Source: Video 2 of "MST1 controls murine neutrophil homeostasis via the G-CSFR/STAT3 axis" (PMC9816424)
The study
The authors compare control mice with mice lacking MST1 (Mst1-/-) to ask whether this kinase has a role in how neutrophils are produced, respond to the cytokine G-CSF, and pass between bone marrow and blood.

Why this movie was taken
It is the G-CSF-treated control (Lyz2-eGFP reporter, MST1 present), to set beside an unstimulated control and a G-CSF-treated Mst1-/- reporter mouse. The skull bone marrow of a living, anaesthetised mouse is filmed by intravital multiphoton microscopy, starting 2 hours after intravenous injection of 2.5 µg G-CSF. Green: eGFP-positive cells, which the paper calls neutrophils. Red: vessels, labelled by intravenous QTracker 705. The skull was fixed to the stage to limit breathing movement. Single panel; each frame is a projection of 12 z-planes (4 µm steps), about 15 s apart, for about 30 min. Scale bar 50 µm.

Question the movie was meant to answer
What do the green cells do in the marrow and in relation to the vessels during this period after G-CSF, and how many of them, if any, change position?

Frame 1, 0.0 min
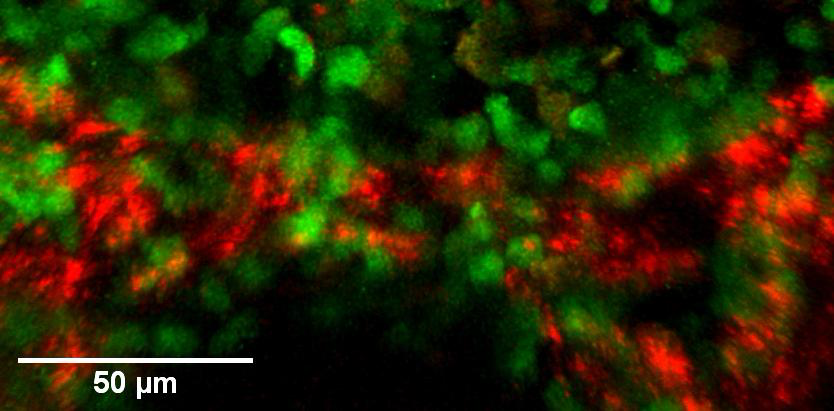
The skull marrow makes neutrophils and stores them in the tissue around its sinusoids, the thin-walled vessels through which cells leave for the blood. In other work, CXCL12 from stromal cells holds neutrophils there through CXCR4, while CXCR2 ligands from endothelium draw them out. G-CSF tips this balance toward release, partly by lowering CXCL12 and CXCR4. Here MST1 is present, so the movie asks how a normal reserve behaves two hours after G-CSF.

The reserve is still well stocked: eGFP-positive cells crowd the spaces between the QTracker-labelled vessels, and many lie against or over them. The projection spans about 45 µm of depth, so overlap cannot tell a cell inside a vessel from one above or below it. eGFP brightness varies widely, probably reflecting maturity as well as depth; Lyz2 is also active in monocytes and macrophages, so not every cell need be a neutrophil. Most cells are rounded, but a bright one in the parenchyma is bent and elongated, a shape that suggests crawling or squeezing between neighbours. A few large parenchymal cells carry both signals and may be macrophages that took up QTracker or autofluoresce. A single frame cannot show who is moving; displacement against the vessels will be the test.

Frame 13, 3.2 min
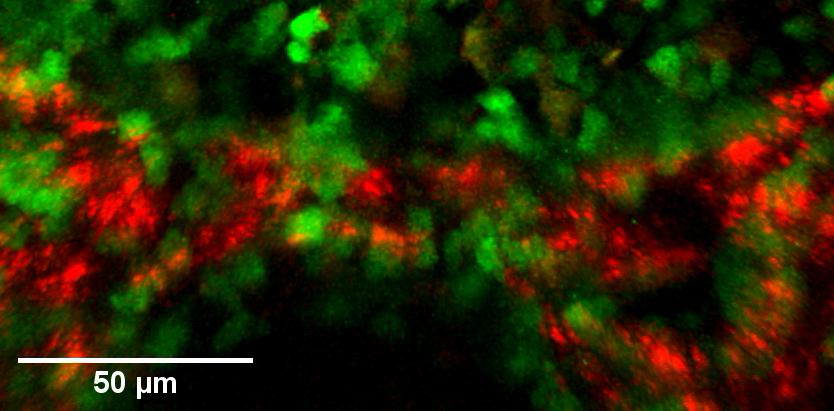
Part of the reserve is now visibly active, but over these three minutes the movement is mostly reshaping and short steps, not release. The bright bent parenchymal cell shortens within about a minute, then becomes two lobes, one extending away from the main vessel band and a small round one staying behind. This could be a neutrophil pushing its front forward while its rear lags, or two cells separating; it has not visibly divided. Farther along, a round cell shifts a few micrometres until it lies against its bright elongated neighbour, and another near the vessel edge goes from compact to elongated.

A round eGFP body also appears over the side vessel at 0.8 minutes and is gone in the next frame. Crawling is too slow for that, so it is probably a blood-borne cell passing or pausing.

The vessels and the large dual-signal cells keep their places to within about a micrometre, so the cell movements are real. The dual-signal cells' stillness fits resident macrophages. A bright cell on the vessel band also stays put, perhaps adherent. No cell can be followed across a vessel wall, and the reserve is not visibly depleted. Whether G-CSF caused this motility needs the unstimulated control.

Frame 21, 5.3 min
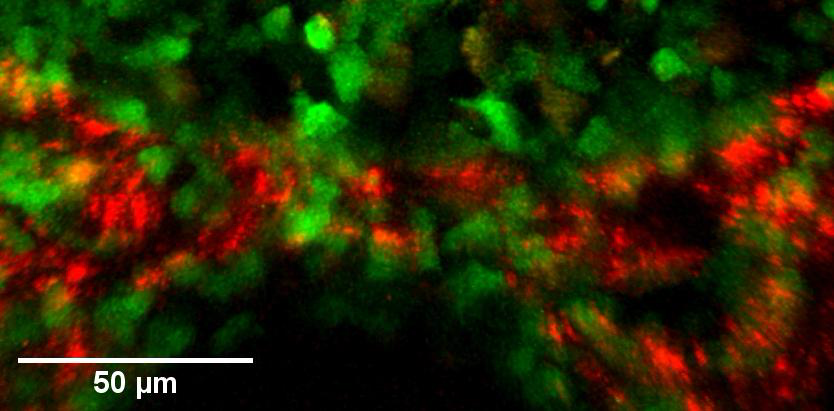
Neutrophils in this part of the marrow are actively crawling but covering little ground, extending and retracting. The bright two-lobed parenchymal cell draws back into one body by about 4 minutes, at the place its leading lobe had reached, then rounds up about 5 µm from its start and farther from the vessel band. That favours one flexible cell whose rear caught up with its front, although the small lobe could have slipped out of sight beneath it.

Closer to the vessel band, another bright cell goes from lobed to elongated and, in the last half minute or so, sends out a thin process away from the vessel. This is probably an actin-driven front or a trailing tail; its next step will tell which. A neighbour beside the band becomes compact, angular and brighter, so it probably changed shape or depth rather than eGFP content.

Where eGFP newly overlaps QTracker in the crowded side region, a cell may have moved onto or into a vessel; the projection cannot say. The bright cell on the band stretches toward an adjacent cell while its base stays put, which fits adhesion. No exit is demonstrated, and many cells barely move.

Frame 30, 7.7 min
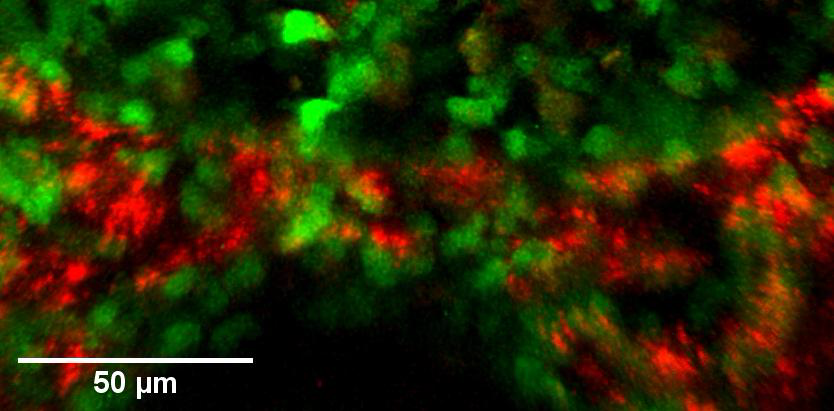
Crawling neutrophils keep extending and pulling in, and one now shows which end leads. The cell beside the vessel band that put out a thin process fills that process with its body over about two minutes, becoming broad and blunt a few micrometres farther from the vessel. The process was therefore probably its front, into which actin growth and rear contraction moved the cell. A compact body splits off behind it by about 6 minutes and ends roughly 10 µm away, so the earlier single elongated cell was more likely two overlapping cells.

The bright parenchymal cell flattens, then spreads into a larger angular shape, shifting about 4 µm sideways. Nearby, a cell narrows into a neck touching its angular neighbour, which extends toward the vessel.

Within the band, an eGFP patch rimmed by QTracker enlarges and persists for about two minutes, too long for a cell carried in free flow. It could be an adherent or crossing neutrophil, or one overlying the vessel. Over the side vessel, by contrast, round bodies show for one frame only at 5.6 and again at 6.9 minutes, as cells passing in blood would. Release remains unproven.

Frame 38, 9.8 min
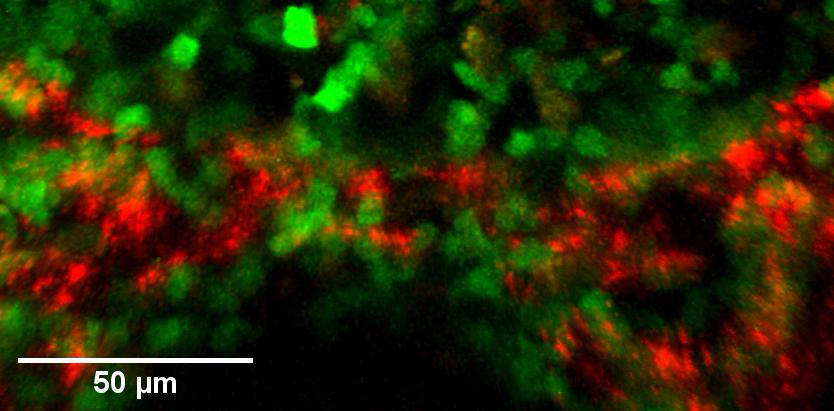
Neighbouring neutrophils now crawl in opposite directions, so two hours after G-CSF their motility is not a uniform drive toward the blood. The bright angular cell beside the vessel band sends a blunt extension toward its dimmer parenchymal neighbour, then pulls its vessel-side end in from about 8.5 minutes. It finishes compact against that neighbour, having shifted some 6-7 µm away from the vessel. A dim body stays behind at the vessel edge, so the extension toward the vessel I described earlier may have been partly a second, overlapping cell.

Farther along, a cell lying parallel to the band reorients and lengthens toward it within about a minute, then broadens at its edge. It may be probing the sinusoid wall, though it partly covers a dimmer cell already there.

The eGFP patch within the band slides a few micrometres and becomes a distinct round body between QTracker-labelled segments. Such slow displacement fits adhesion or crawling, inside or outside the lumen. Faster traffic shares these vessels: a round body fills part of the dark interior of one vessel only at 8.2 minutes, a string of eGFP crosses its far branch only at 9.0, and a bright body shows at the opposite field edge only at 9.3. Most other cells hold position, and no exit is shown.

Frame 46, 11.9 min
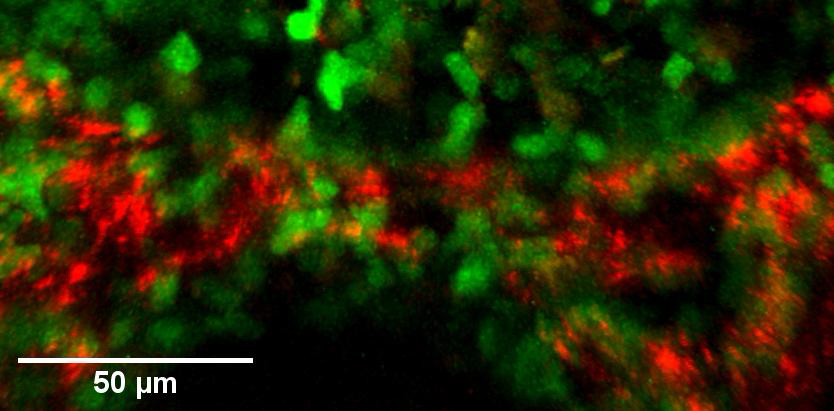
Neutrophils keep crawling, and one seems to bend around an obstacle. In a gap between QTracker-labelled segments, a curved cell becomes U-shaped by about 10.6-11 minutes; its far arm persists while the first withdraws by 11.7, shifting eGFP roughly 7 µm. A soft neutrophil could do this by extending a front around an unlabelled cell and contracting its rear, though a dim body already on the far side might instead have joined it.

At the upper vessel edge, a cell narrows into a wedge whose tip points into the parenchyma and holds for about a minute, again away from the blood. The bright cell against its dimmer parenchymal partner swings its free end toward the vessel, but its body stays beside that partner.

On the band, a small round body becomes distinct from the bright cluster after 11.2 minutes, perhaps a separating cell or a lobe. The nearby eGFP patch persists, consistent with adhesion. Motility remains local and mixed in direction, with no demonstrable exit or depletion.

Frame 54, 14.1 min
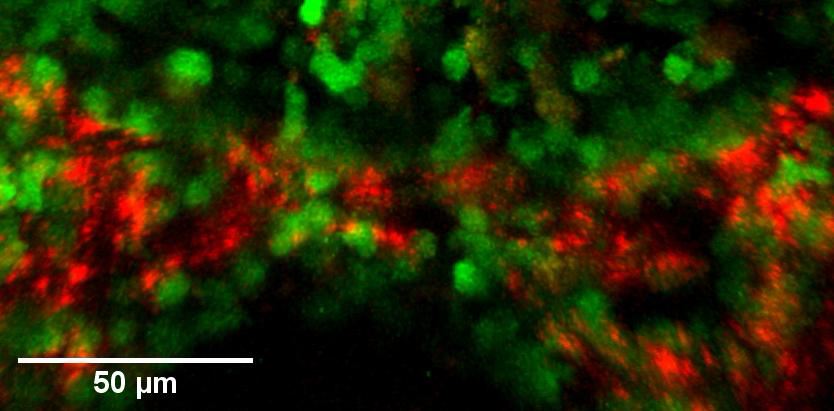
Neutrophils are testing paths through crowded marrow, and the wedge-shaped cell at the upper vessel edge shows it best. It sends a thin neck several micrometres toward the bright parenchymal cell, seems to touch it at 12.7-13.0 minutes, then loses contact. By 13.8 its tip points straight into the parenchyma, and by 14.1 the cell is a column about 13 µm long with a narrower base. Material flowing from base into tip fits a steerable actin-driven front, with the cell drawing away from the vessel, though its base has not clearly let go.

The bright cell swings its free end toward that neck, then by 13.8 spreads into a curved shape with a new arm, staying at its site. Whether the brief contact redirected either cell is a guess.

The elongated cell oriented toward the band becomes broad and dim at the vessel edge, probably flattening or changing depth. From about 13.8, eGFP extends farther over the vessel at the side; a cell may be crawling there, but its side of the wall is unknown. Exit remains unproven.

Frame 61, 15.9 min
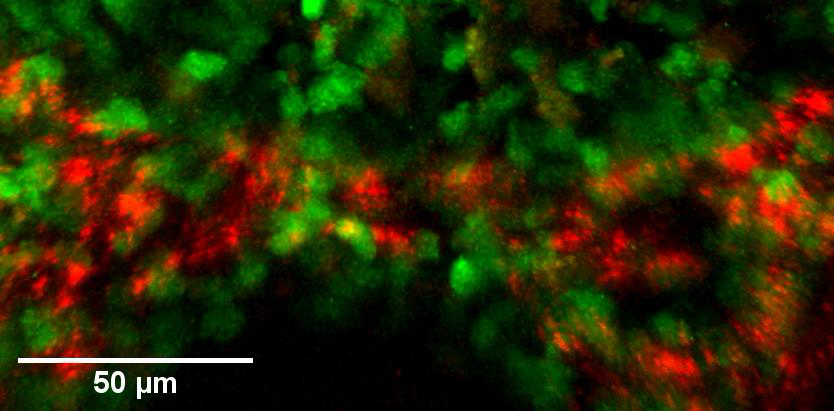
The column-shaped neutrophil now pulls its rear off the vessel edge, completing a crawling step away from the blood. Its tip hardly advances; instead its body swells by 14.9 minutes, and its base withdraws about 4-5 µm, leaving a compact cell by 15.4-15.9. Myosin-driven rear contraction behind a halted front would do this. A faint haze marks the old base, perhaps a trailing remnant or a deeper cell. The tip stops beside a small dual-signal spot, with a little eGFP lobe beside it, so the front may be blocked or skirting an obstacle.

Its bright, curved neighbour holds its shape until 14.9, then compacts within half a minute as a narrow body becomes distinct above it: two cells parting, or a retracted arm.

The broad cell at the band's edge likewise draws in its vessel side. Over the side vessel, an irregular cell rounds up about 6 µm away, too slowly for free flow. On the band, eGFP–QTracker overlap strengthens from about 15.4, which may mean closer contact or changed depth. Exit is still not shown.

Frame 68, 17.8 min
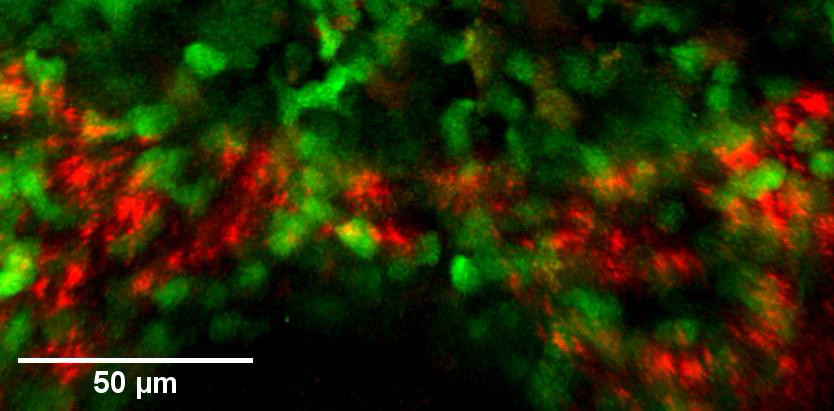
A neutrophil is now crawling along the vessel on the opposite side of the field, the clearest net displacement so far. A bright cell enters the field there at about 17.0 minutes and advances some 5 µm in under a minute. That pace is typical of amoeboid crawling and far too slow for free flow, but the projection still cannot say which side of the wall it is on. Just above it, an irregular cell elongates diagonally along the vessel. In contrast, a dim round body lies in the dark interior of the other side vessel for one frame only, at 17.8 minutes, probably a cell passing in blood.

In the parenchyma, the compact bright cell stretches from 17.0 to 17.3 minutes and meets the former column-shaped cell, making an uninterrupted eGFP band about 20 µm long. Probably two neutrophils are pressed end to end, though one may overlie the other; fusion is not implied. Another parenchymal cell lengthens into an arc around an unlabelled space, as a soft cell skirting an obstacle would.

The cell with strong QTracker overlap on the band stays put while the overlap fades after 16.2 minutes, so that change probably reflects depth or shape, not a step toward exit. The reserve is not visibly depleted.

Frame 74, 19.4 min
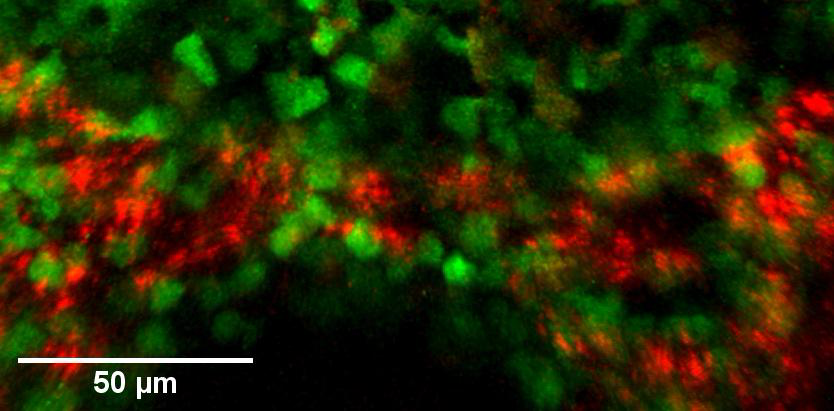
Two neutrophils pressed end to end in the parenchyma now part, which strengthens the two-cell reading and rules out fusion. Their joint eGFP band thins by 18.6 minutes and breaks by 18.8; each cell then shortens into a compact, angular body, with centres about 12 µm apart. Loss of a weak contact as each rear contracts would explain so quick a release. A nearby rounded cell meanwhile stretches into a wedge, and the arc-shaped cell draws its mass into a broader body beside the unlabelled space.

The neutrophil over the side vessel continues inward another 6-7 µm, about 4 µm per minute, which still fits crawling. It also shrinks and dims, probably because it is changing depth; that could be movement along or across the wall, but disappearance into blood is not seen. Farther up that vessel, a cell thins into a narrow strip, then fades.

The cells on the central band stay attached, so motility remains local and most of the visible reserve is still in place.

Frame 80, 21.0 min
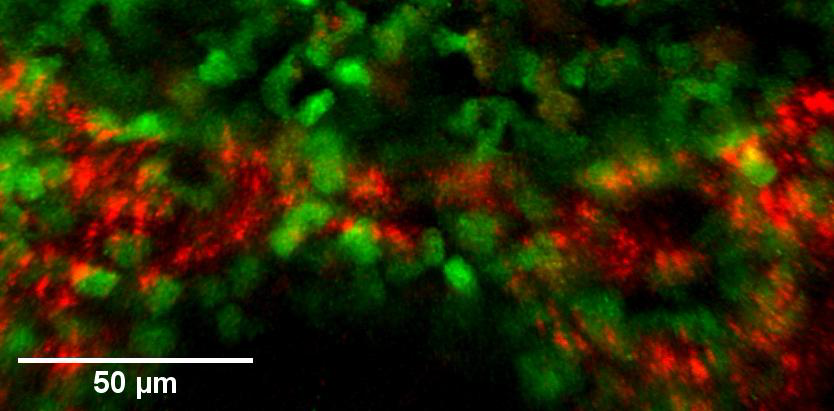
Neutrophils that looked like single bodies are pulling apart around unlabelled neighbours. After 19.6 minutes the angular parenchymal cell develops a notch. By 20.4 it resolves into a bright, compact cell that moves off and a dimmer one left as a crescent around a dark space, about 9 µm apart. My earlier "compact, angular body" was therefore probably two overlapping cells. The crescent's upper end stays by the small dual-signal spot, perhaps anchored there or wrapped around an unlabelled cell. The nearby wedge-shaped cell swings round, shortens and shifts about 5 µm, as a crawler does when it re-forms its front.

Over the side vessel, a neutrophil, probably the one followed earlier, travels about 10 µm inward. It overlaps QTracker from about 19.9 minutes, then lies elongated and bright beyond it by 21.0. This fits crawling along or under the wall; crossing is unproven. Within the vessel band, a dim cell thins to a rim below a widening dark gap, probably by reshaping or changing depth. Most clustered cells stay put.

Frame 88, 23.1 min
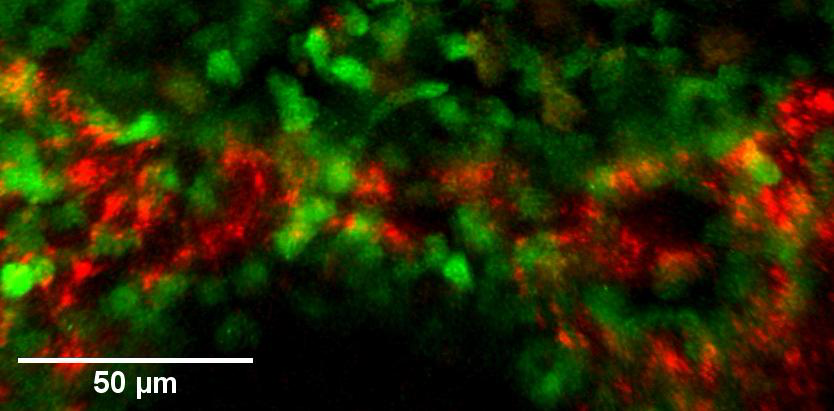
Neutrophils show slow crawling beside appearances too brief for it, and the brief ones are now at their brightest. Beside the side vessel, one crawls about 8 µm inward by 21.8 minutes, at roughly 10 µm per minute, then turns and moves some 6 µm away from the vessel more slowly. Such turning fits exploratory crawling.

In contrast, a very bright body lies in the dark interior of the vessel at the opposite side only at 21.5 minutes, one on the central band only at 21.8, and one over the side vessel only at 22.0. The positions run in order along the vessels, about 77 and then 63 µm apart. This could be a single cell carried or rolling along at 4-5 µm per second, or separate blood-borne cells that briefly slow. It may have come from elsewhere, so this does not show local release. Another bright cell at the outer end of the side vessel, and a slender curved one in the parenchyma, appear only at 23.1.

The crescent-shaped cell frees its upper end from the dual-signal spot by 22.8 minutes and gathers against its bright partner into one broad body. It was therefore not firmly anchored, and my two-cell reading is less secure. Most clustered cells remain.

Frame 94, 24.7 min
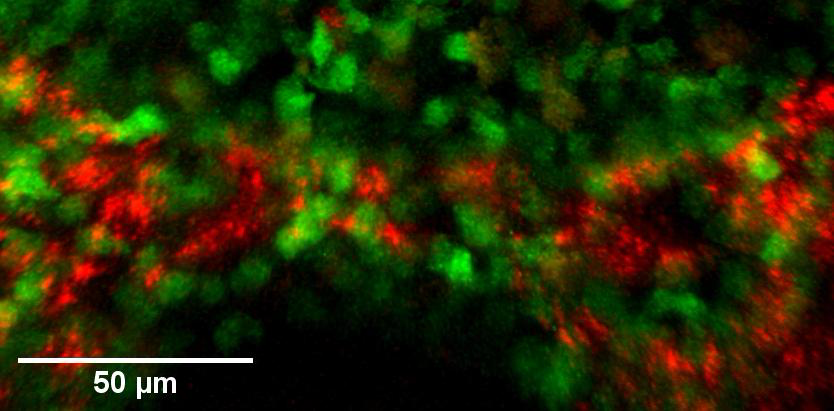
Vessel-associated cells can let go as suddenly as they arrive, which strengthens the blood-borne reading of the brief appearances. The very bright cell at the outer end of the side vessel stays nearly in place from 23.1 to 24.2 minutes, enlarges in its last frame, and is gone 15 seconds later. Temporary adhesion followed by detachment into flow would explain this, although the cell lies at the field edge and may simply have slipped out of view. The slender, curved cell in the parenchyma lasts only one frame, too brief for crawling; it may have been squeezed through a poorly labelled capillary.

Parenchymal neutrophils keep to the slower tempo. An elongated bright cell rounds up by about 24 minutes, then becomes angular and sends a fine process toward a neighbour that has itself shortened. At the upper vessel edge, a slender cell thickens at its parenchymal end while its narrow end stays by the vessel. Most clustered cells remain, and nothing here shows a marrow cell entering blood.

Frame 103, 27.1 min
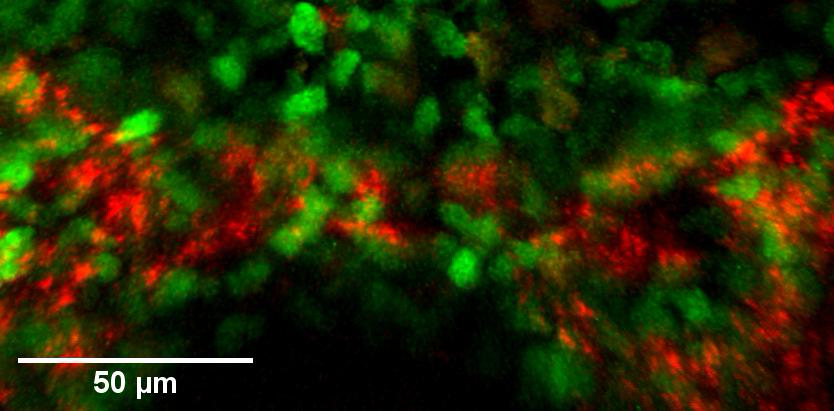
Crowded neutrophils keep making and breaking contacts, now with one clear front-and-rear cycle. Near the small dual-signal spot, a narrow cell gathers into a broad, bright body by about 26 minutes, trails a short tail until 26.5, then pulls it in. It ends roughly 5 µm farther from the vessel band, as expected when myosin contracts the rear. The fine process seen earlier was followed by contact: two neighbours stretch toward each other and touch around 25.5-26 minutes, then part and round up.

Below the band, a cell curves round an unlabelled space, probably skirting another cell. Over the vessel on the opposite side from the earlier bright edge cell, two eGFP bodies form one streak at 26.5 minutes that breaks up and dims by 27.1; overlap or changing depth could explain this as well as crawling.

Where that bright edge cell had been, at the outer end of its vessel, another brightens and enlarges after 26.5, by arrival, depth change or a short crawl. A round body farther in along the same vessel is present only at 27.1, probably a passing blood-borne cell. The central cluster stays attached, and neither release nor depletion is shown.

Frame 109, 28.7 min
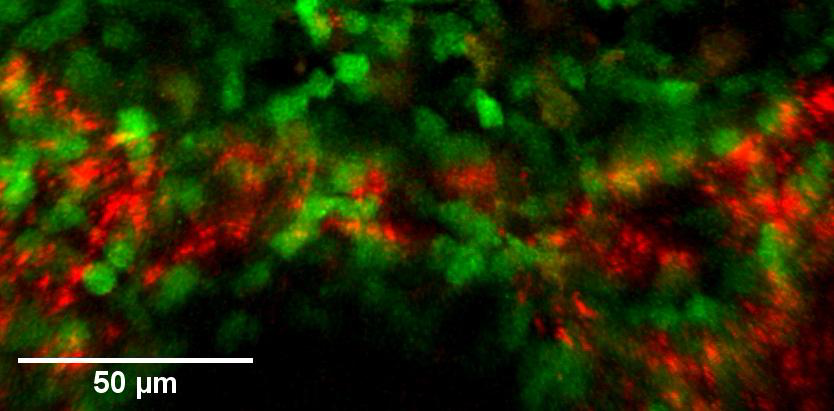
Blood-associated and marrow-resident neutrophils keep their two tempos to the end of this interval. Over one vessel region, a bright, elongated eGFP body shifts about 5 µm inward from the field edge in 15 seconds, then is gone by 27.6 minutes. Two round cells appear nearby only at 28.7, and a bright pair over the opposite vessel peaks at 28.1 and vanishes by 28.4. These probably are circulating cells that roll or pause on the wall and let go; their origin is unknown.

In the parenchyma, a broad cell stretches toward a compact neighbour from 27.3 minutes, narrows to a curved neck by 28.4 and ends beaded, with a small lobe at the neighbour's edge. It is probably pushing a front through a tight gap. Another cell rounds up and brightens, then turns angular.

At the vessel edge, a bright cell changes from elongated to rounded without leaving. The central cluster reshapes but remains, so neither release nor depletion is demonstrated.

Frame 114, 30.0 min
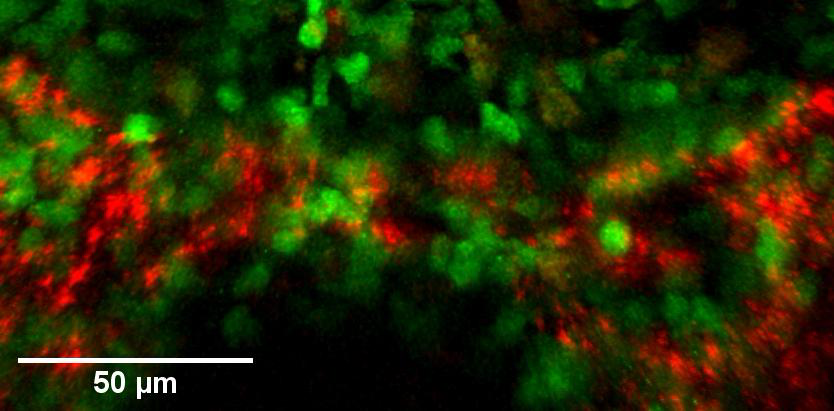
Brief vessel appearances and slow crawling continue side by side as the movie ends. The two round cells over the side vessel at 28.7 minutes are gone 15 seconds later. Over the opposite vessel, a round cell appears only at 29.5, and a brighter one about 7 µm away only at 30.0. This fits circulating cells pausing on the wall, but shows no local release.

In the parenchyma, a compact bright cell tapers from about 28.9 minutes and shifts some 3-4 µm toward the vessel band, as a crawler does behind a new front. The beaded neck separates from the broad body, which rounds up, and becomes a slender column. It was therefore probably a third, squeezed cell and not that body's front.

The central cluster only reshapes. Over 30 minutes a minority of cells crawled, without a shared direction, and the visible reserve was not obviously depleted. G-CSF's contribution, and MST1's, need the comparison movies.

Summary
Skull marrow holds a neutrophil reserve around its sinusoids. In other work, CXCL12–CXCR4 retains these cells, and G-CSF mobilises them through CXCR2, releasing the ligand CXCL2 from marrow endothelium (PMC6767022). Two hours after G-CSF, eGFP-positive cells crowded this tissue (0 min), and they still did at 30 min.

A minority crawled by extending a front and contracting the rear, with no shared direction. By 9.8 min one cell had moved 6-7 µm away from the vessel, and by 15.9 min another had drawn its base off the vessel edge. Two cells, probably pressed end to end at 17.8 min, parted by 18.8. From 17.0 to 21.8 min, what looks like one cell travelled nearly 30 µm along the side vessel at roughly 4-10 µm per minute, an amoeboid pace.

A second, faster tempo ran throughout: from 0.8 min on, eGFP bodies appeared over vessels and vanished within 15-30 seconds, probably blood-borne cells passing or pausing. Meanwhile a cluster on the central band reshaped but remained.

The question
The movie answers it partly. The eGFP-positive cells mostly stay in place, many reshaping. Of 83 bodies that could be followed for at least five minutes by a rough automated count, 17 ever shifted more than 5 µm in five minutes; the count misses shorter tracks, including the side-vessel crawler. Movement goes toward, along and away from vessels (9.8, 15.9, 17.0-23.1 and 28.9-30.0 min). Vessels and dual-signal cells keep their places to within 1-3 µm, so this is not drift.

Contact with vessels is common, but the projection hides which side of the wall a cell is on. No exit into blood is demonstrated. Total eGFP signal is nearly unchanged; it falls about 7% in the upper marrow and rises by a similar amount elsewhere, which a slow depth drift could also cause. In 10-minute stretches 3-7 of 36-38 cells moved this far here, against 1 of 26 in the unstimulated movie and 3-4 of 37-44 in the Mst1-/- one. These are single fields of unequal brightness, so this cannot establish effects of G-CSF or MST1.

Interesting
1. Some 60 cell-sized bodies were present for one frame only, and just one lay in the upper marrow, about a third of the field (examples at 0.8, 8.2, 22.0 and 28.7 min). At 21.5, 21.8 and 22.0 min, bright bodies appeared in order along the vessels, perhaps one cell moving at 4-5 µm per second. Vessel-associated eGFP would then include passers-by as well as leavers. Moderately sure; depth changes could mimic some. Test: faster imaging, with transferred, differently labelled blood neutrophils.

2. One parenchymal patch, beside a small dual-signal spot, stays unusually active (0, 9.8, 17.8, 23.1 and 30.0 min), and the two largest five-minute shifts, about 9 µm, were followed there. It could be a local chemokine source, a tight passage or a poorly labelled capillary; a slender cell near it at 23.1 lasts one frame. Low confidence, from one field. Test: map track density against CXCL12-reporter stroma and an endothelial wall label.

3. Large dual-signal cells hardly move while neutrophils reshape around them. They may be resident macrophages that retain or clear neutrophils. Fairly sure they are stationary, unsure of identity, since autofluorescence is possible. Test: image before QTracker, label macrophages (CD169 or F4/80), then deplete them and measure neutrophil motility.

